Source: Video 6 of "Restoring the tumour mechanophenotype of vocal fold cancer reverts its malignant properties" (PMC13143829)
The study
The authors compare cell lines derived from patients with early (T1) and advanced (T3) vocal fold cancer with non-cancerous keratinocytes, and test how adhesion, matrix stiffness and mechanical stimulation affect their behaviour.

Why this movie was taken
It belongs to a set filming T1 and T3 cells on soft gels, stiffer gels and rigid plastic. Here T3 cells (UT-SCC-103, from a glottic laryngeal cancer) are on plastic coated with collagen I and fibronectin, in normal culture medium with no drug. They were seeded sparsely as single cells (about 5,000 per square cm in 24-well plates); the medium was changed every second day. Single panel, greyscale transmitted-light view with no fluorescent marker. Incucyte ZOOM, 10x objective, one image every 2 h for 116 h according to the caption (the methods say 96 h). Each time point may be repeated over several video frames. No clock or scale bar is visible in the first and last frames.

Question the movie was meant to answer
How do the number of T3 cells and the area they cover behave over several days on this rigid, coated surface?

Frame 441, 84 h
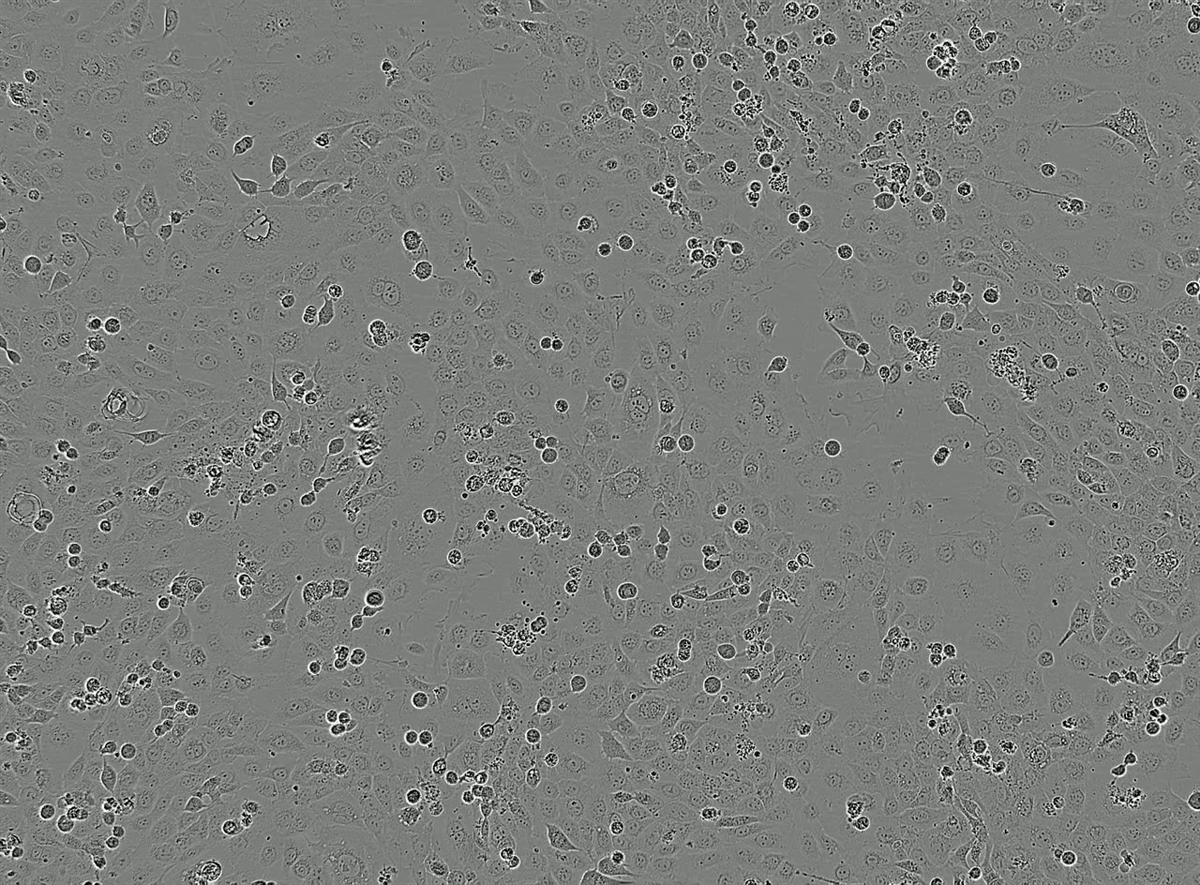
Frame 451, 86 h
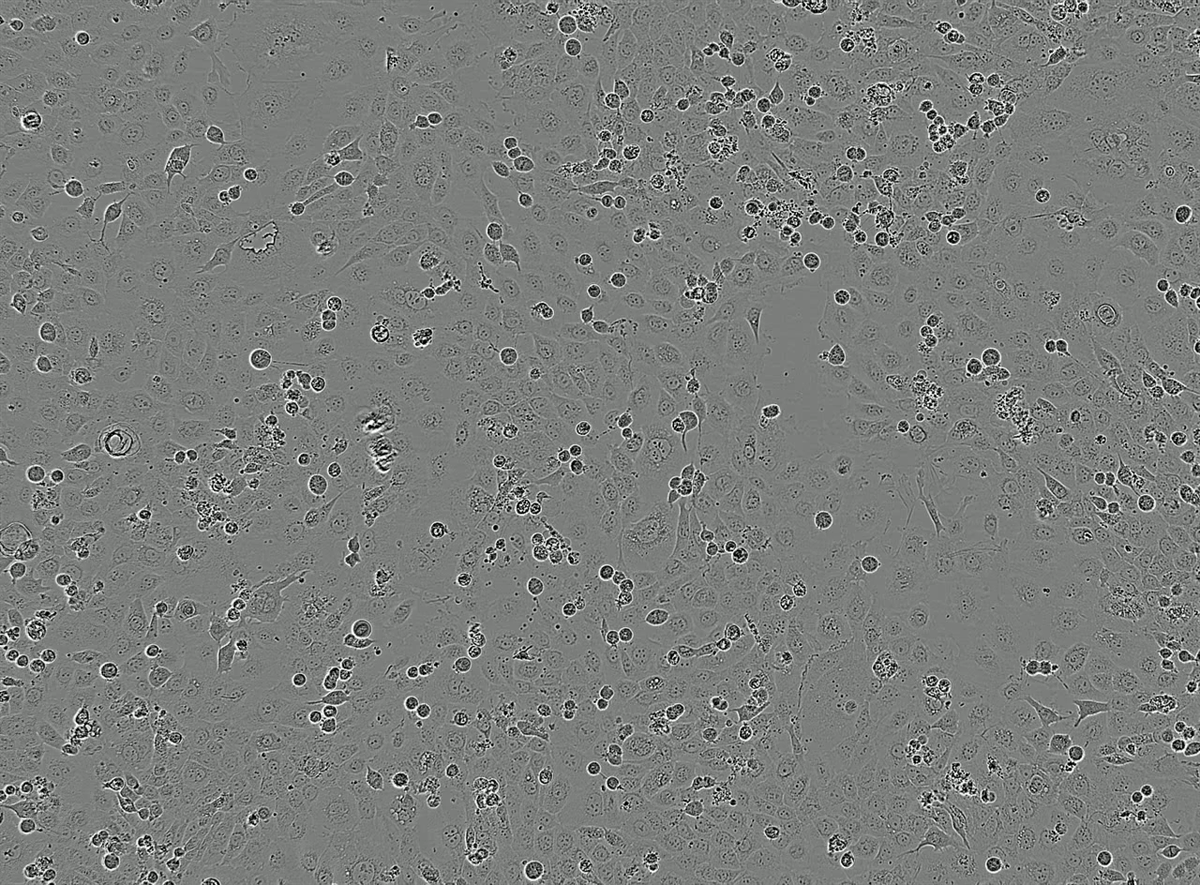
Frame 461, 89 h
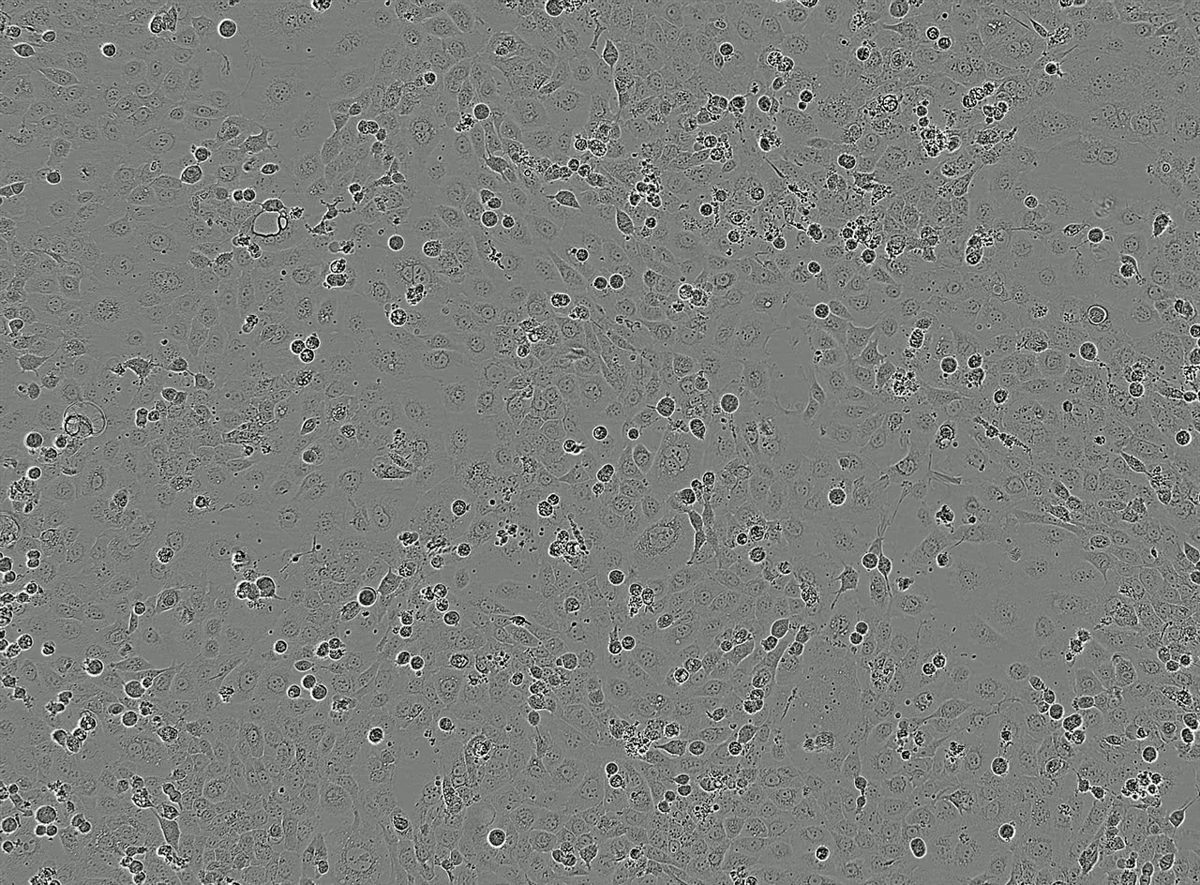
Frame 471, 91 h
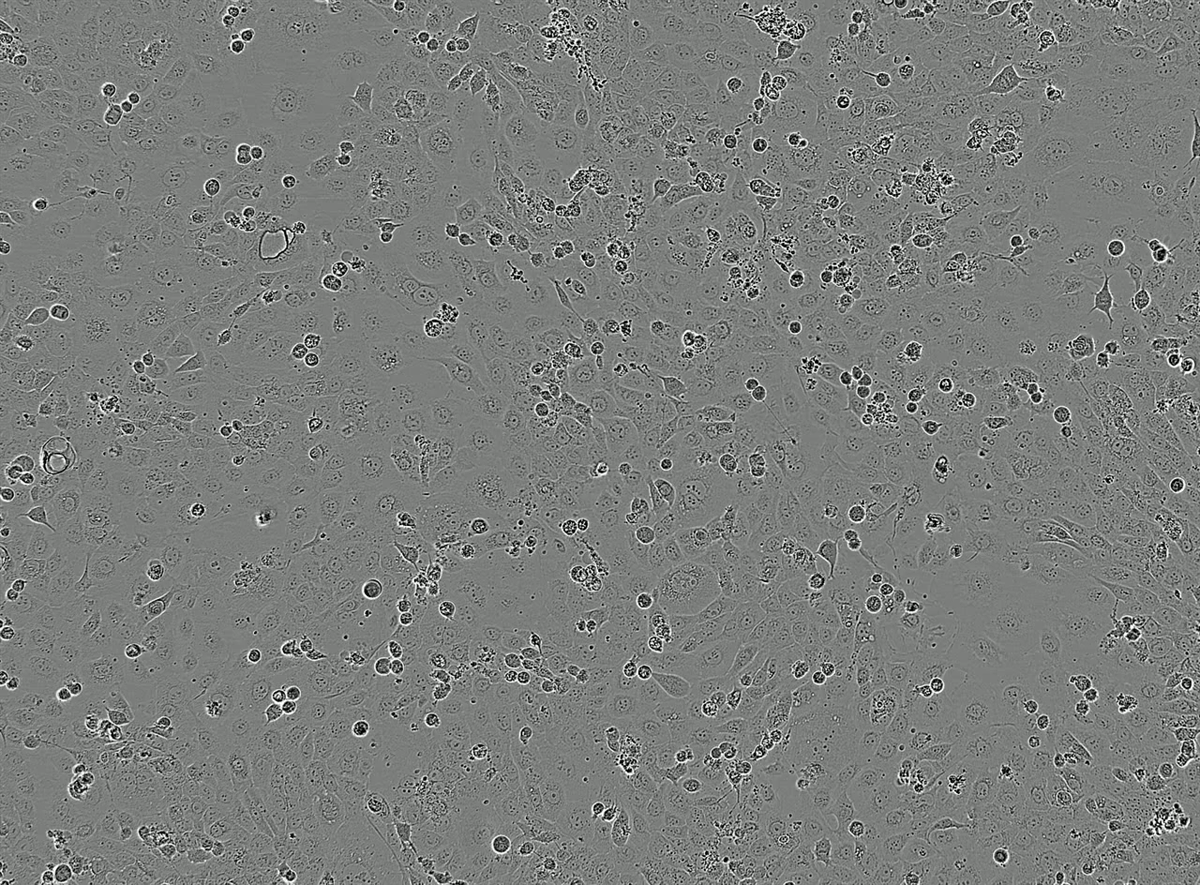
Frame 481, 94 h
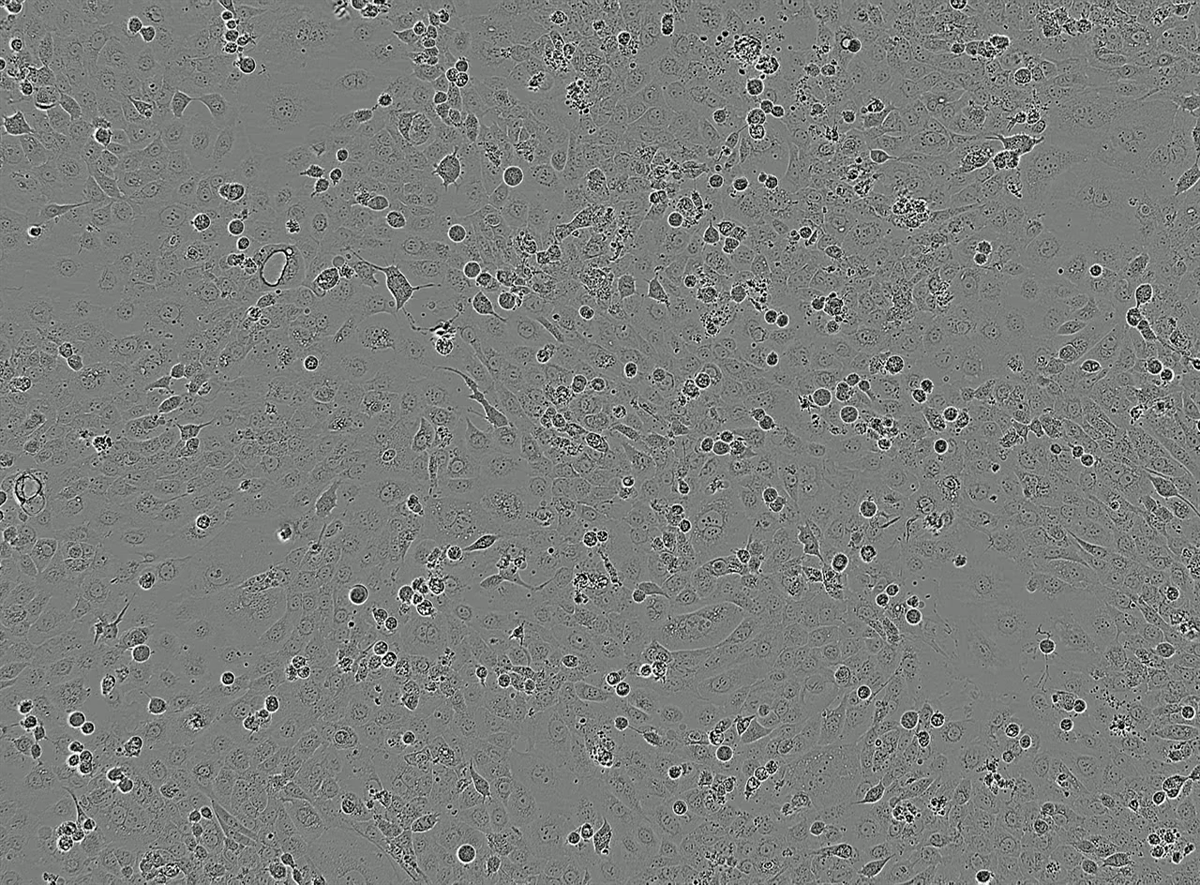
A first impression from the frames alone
The carcinoma sheet flows fastest after it becomes confluent. Frames and earlier notes: after about 82 h the sheet begins moving downward over the plate. It reaches about one cell width per image after 96 h, when cover is already 97% or more, while marks fixed to the vessel stay put. Established knowledge: many epithelial layers slow and jam as they crowd, so speeding up at full cover is unusual for a wound-free layer, although flowing or unjammed tumour layers are known. Inference: persistent division, rounding and death may keep the layer fluid, full connection may allow long-range alignment of crawling, or tissue outside the field may be pulling.

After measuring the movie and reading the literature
Cancer cell sheet streams together after filling dish
In two of two filmed wells on plastic, advanced vocal fold cancer cells went from scattered crawling to a shared stream as they covered the dish, but why they did so, and whether each cell sped up, was not tested.

It is not shown that single cells move fastest after confluence, nor why the sheet flows; 2 h images of one field per well cannot test either. What is seen is that T3 vocal fold cancer cells turn from scattered crawling to shared streaming, in 2 of 2 wells on plastic.

The clock had to be corrected. Images change every ten frames from frame 1, so the flagged span is about 86-114 h. The plate also shifted: fixed marks jitter by 12-14 px and step about 15 px at 92 h in three of three wells. I registered images to these marks.

In the main well, displacements at 70-82 h have no common direction (order 0.12, 97 matches). A downward excess appears at 82-88 h (39 matches against 11-15 elsewhere) and grows to 146 against 10-14. Order reaches 0.89 at 98-106 h (31 matches). The stream moves 39-54 px per 2 h, about 27-38 um/h on an inferred scale. It is slowest at the right, but the left is at least as fast as the centre. Texture cover was already about 0.9 at 80 h.

On Matrigel a rightward excess begins in the same bin and reaches 177 against 18. That path was less steady: confident matches ran down-right at 88-94 h, and order dipped to 0.45 before settling at 0.80-0.84. From 94 h the two wells flow at about right angles, which excludes common drift. A third confluent T3 field, filmed every 10 min, shows only patchy order, 0.28-0.61. T1 showed no net shift but never filled its field, so it cannot show that the flow is special to T3.

Alignment of cells that were already motile is the simplest account. Sparse cells move about 27-31 px per 2 h here and 41-50 px on Matrigel. Late values are 1.3-1.9 times higher, which better persistence could give, but real acceleration is not excluded. Fresh medium is a serious rival: both wells start together, and EGF drives flocking in these cells. A swirl larger than the view could set the direction.

The source paper already reports that T3 monolayers flock rather than jam, with flat speed and modest order. PMC12866692 shows sustained T3 flocking after EGF; PMC6131553 shows unwounded keratinocyte sheets streaming after refeeding. What remains is a small extension: the onset followed from sparse seeding in ordinary medium, in two wells. Ten-minute imaging through confluence, whole-well views and recorded medium changes would decide the cause.

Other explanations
1. Stage or plate drift: under 2%. For: shared -15 px step at 92 h; both wells lean downward at 88-94 h. Against: flow remains after registration, lasts about 20 h, and diverges between wells from 94 h.
2. Fresh medium (growth factors) triggers the flow: about 20%. For: medium changed every second day; both wells begin in the 82-88 h bin although the Matrigel well looks confluent earlier; EGF drives T3 flocking. Against: onset precedes the 92 h step; no starvation. Change times are not given and mean grey showed no marker, so untested.
3. Flow set from outside the view (well edge, large swirl, gap being filled): about 15%. For: slower toward the right with a slight turn. Untested; may coexist with alignment.
4. Each cell truly accelerates with crowding, division or death: about 7%. For: displacement exceeds the sparse value in 2 of 2 wells and rises 39 to 54 px. Against: the paper's T3 monolayer speed is flat.
5. Loose debris carried by liquid: about 1%. Against: flat attached cells move with the field in crops.

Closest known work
Nearest: PMC12866692 (opened): the same T1 and T3 vocal fold cancer cells show sustained flocking, T3 as a 'flocking liquid', connexin dependent. Differs: induced by EGF after serum starvation of monolayers.
PMC13143829 (source, opened): confluent T3 flocks without jamming, with modest order; no sparse-to-confluent time course in what I read.
PMC6131553 (opened): unwounded confluent HaCaT sheets flow at up to 37 um/h after starvation and refeeding; neighbour alignment is better at higher density. Differs in cell type and trigger; unstarved cells moved little.
PMC9577106 (abstract only): compression raises cancer-cell migration. PMC9371707 (abstract only): keratinocyte sheet displacement on exit from quiescence.
Left as new: only the onset followed from sparse seeding in ordinary medium, in 2 wells.

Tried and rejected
Whole-field correlation per 2 h pair was mostly noise in the main well even late (null z up to 5.5). Small-tile correlation was mostly noise in the main well, clean only late on Matrigel. Unregistered correlation was biased by the stage step. Small-patch matching gave few late passes (2-4%) and crashed on Matrigel. Coarse Matrigel matching was too sparse late and was replaced by finer blocks. One Matrigel image had a doubtful registration and was set by hand to its neighbours. A first Video 29 run returned nothing; the rerun used half the pairs. Mean grey gave no medium-change marker. 'Fastest at centre' rejected: the left is as fast.

